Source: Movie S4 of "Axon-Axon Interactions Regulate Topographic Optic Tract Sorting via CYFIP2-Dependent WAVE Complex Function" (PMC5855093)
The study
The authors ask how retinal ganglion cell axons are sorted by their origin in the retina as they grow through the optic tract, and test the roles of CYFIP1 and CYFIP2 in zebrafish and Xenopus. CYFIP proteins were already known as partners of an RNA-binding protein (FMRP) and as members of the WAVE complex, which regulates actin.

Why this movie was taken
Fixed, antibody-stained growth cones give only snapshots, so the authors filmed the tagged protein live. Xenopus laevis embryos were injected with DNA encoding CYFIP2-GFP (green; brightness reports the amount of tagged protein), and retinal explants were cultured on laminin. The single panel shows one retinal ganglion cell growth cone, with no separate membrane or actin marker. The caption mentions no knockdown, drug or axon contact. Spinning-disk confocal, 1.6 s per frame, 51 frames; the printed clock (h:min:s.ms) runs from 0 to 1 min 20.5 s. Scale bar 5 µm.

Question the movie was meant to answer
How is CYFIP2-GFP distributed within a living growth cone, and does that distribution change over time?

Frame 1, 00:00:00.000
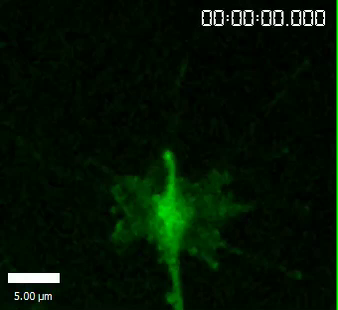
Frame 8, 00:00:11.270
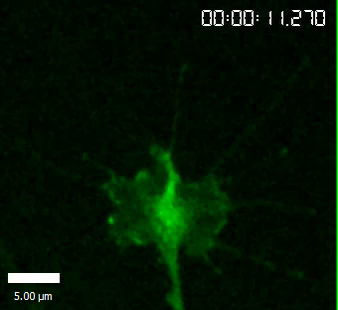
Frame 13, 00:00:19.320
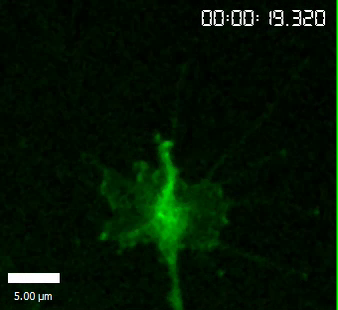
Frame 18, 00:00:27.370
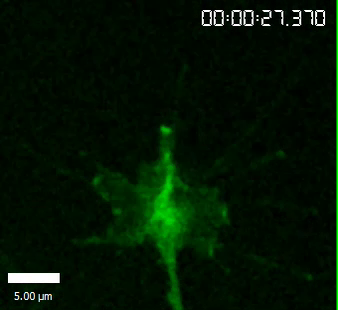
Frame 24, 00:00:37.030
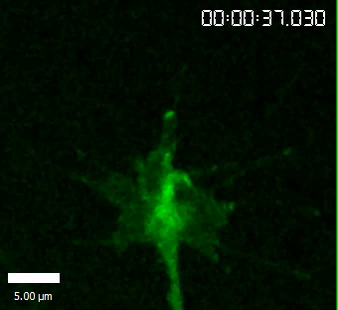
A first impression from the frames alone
A CYFIP2-GFP spot stays where the original tip was while the process grows past it, and it changes form late. Seen: the rounded spot at the first tip stays within about half a micrometre for 80 s, while the cap, neck and lamellae move around it. It is the blunt apex of the bright core at about 29-34 s, a short rod near 38 s, a compact spot at 42-60 s, and appears as two or three beads in line at about 76-77 s. Established: CYFIP2 belongs to the WAVE complex and also binds FMRP-family proteins. Inference: a cap left behind may have become a substrate-held store, an RNA-protein particle or an adhesion-linked patch. Its failure to flow rearward suggests it is not carried on flowing actin. Its identity is weakest at 29-34 s, when it merges with the core.

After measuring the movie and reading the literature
A protein spot stays put as growth passes
In one crawling frog nerve tip, one bright spot of the tagged protein CYFIP2 stayed within about a tenth of a micrometre of the same place for 80 seconds while a new finger grew over 5 micrometres past it and the bright centre withdrew; the film cannot tell what the spot is, and no other moving protrusion in it left such a spot.

What the spot is remains untested: the movie has no RNA, volume, membrane or adhesion label. Nor did the pattern recur: of 13 moving protrusion features in this cell, only this one had a fixed spot near its start.

What is seen is one spot in one growth cone. It sits at the front of the bright central finger when the film begins, and over 80 s its tracked position has an SD of 0.10 µm in each axis. At 14-16 s a bright cap leaves the place and travels about 5.3 µm at 0.17 µm/s, building a dim-necked process, while the bright core withdraws behind. The spot remains between them. A maximum lies there in 50 of 51 frames; the same rule at 388 other seeds reached at most 82%. Repeated frames, saturation in sampled frames and evident stage drift do not explain it.

Several parts of the first account fail. A trailing bead is present in 25 frames from frame 2, so it is not a late change of form. Identity is weakest at frame 11, where the spot is only a shoulder behind the cap; a fit still wants a spot of nearly normal amplitude there but improves little, so continuity is likely, not proven. The spot precedes the bright cap, which leaves at full contrast, so it is probably not cap residue. I measured no coherent rearward flow, by a method that recovered synthetic shifts. GFP texture need not follow actin, so failure to flow carries no weight.

My first choice, at about 35%, is a static CYFIP2 particle. The source paper reports most shaft puncta on RNA, over half of those granules static or oscillatory, and in Movie S5 one of similar size parks. Its proximity data cut both ways: CYFIP2-FXR contacts are mostly central, CYFIP2-NCKAP1 contacts mostly peripheral (Figure 5J), and this spot passes from one setting to the other. A thick point at the nearby filopodium base (about 30%) or an adhesion or WAVE patch (about 25%) fit almost as well. Docked RNA precedes most shaft protrusions in these neurons in vivo, but one of 13 here does not support that as a rule for this growth cone.

The figures and supplement pages I opened do not report this spot. What is new is small: a known kind of static CYFIP2 particle, perhaps, in a growth cone process. The decisive test is CYFIP2-GFP with labelled RNA and a volume dye, plus an adhesion marker in TIRF, over many protrusions in many cells.

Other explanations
1. Fixed thick point (varicosity, fold, organelle-filled node, volume effect), about 30%. For: no volume or membrane marker; shaft features persist too; it sits where core and filopodium meet. Against: stays compact and fixed while the neck changes shape.
2. Adhesion-linked or WAVE-complex patch at the filopodium base, about 25%. For: fixed relative to the field; a veil advances over it; integrin shaft adhesions in fibroblasts are overrun by lamellipodia; CYFIP2-NCKAP1 contacts are mostly peripheral. Against: no adhesion marker; Arp2/3 spots in filopodia are highly dynamic and do not appear adhesion-dependent; 12 of 13 other moving features leave no such patch.
3. WAVE cap residue left at the old tip (first reader), about 7%. For: spot and cap merge at frames 10-11. Against: the spot precedes the bright cap; the cap leaves at full contrast (87-88, frames 11-12).
4. Different particles in succession, or pixel/codec artefact, about 3%. For: frame 11 unresolved; compression can favour zero displacement. Against: best correlation at zero shift (0.88) and a clear peak in every other frame.
On 'failure to flow rearward': most of 24 lamella blocks gave zero shift, the rest only 1 px, in no common direction; the neck moved forward. Synthetic shifts of 0.5-2 px/frame were recovered in all 9 tests, to the nearest pixel or rounded up, so coherent flow of the GFP texture of about 0.03 µm/s or more should show. GFP texture need not follow actin, so actin flow itself remains unmeasured and the inference is not supported.

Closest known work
Nearest: PMC5855093 (opened, passages and figures): static CYFIP2-GFP/RNA granules in axon shafts; same protein and cell type. Left as new: one such fixed spot in a growth cone process, without RNA evidence.
PMC5563073 (opened, passages): in Xenopus retinal axons in vivo 40.8% of RNA granules are stationary (<1 µm in 1 min) and 84% of protrusions have docked RNA at their base before emergence. Same cell type; RNA not CYFIP2, shaft branches not a growth cone. Here only 1 of 13 moving features has a fixed spot.
PMC4167701 (opened, passages): filopodial shaft adhesions overrun by lamellipodium; same geometry, integrin in fibroblasts.
PMC2639383 (opened, passages): Arp2/3 spots in filopodia, but dynamic.
PMC3283487 (opened, one passage): integrin adhesions in growth cones; no CYFIP.
PMC6333918 (abstract only): RNA granules on endosomes that often pause on mitochondria, retinal axons.

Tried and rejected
Late splitting: trailing bead in 25 of 51 frames from frame 2. Weakest identity at 29-34 s: the weak point is frame 11. General launch-site landmark: 1 of 13. Retrograde-flow comparison: none measured, with a synthetic check. Threshold tip tracking failed after frame 20; cap track of a check used instead. Shaft registration gave lateral shifts up to 2.4 px, read as shaft bending because the spot and filopodium tip did not share them. In a check the fixed-spot score for the cap that leaves the spot is 0.86 rather than 0.98 because it uses a coarser search grid and a tighter radius; the track itself starts on the spot and jumps to the cap.

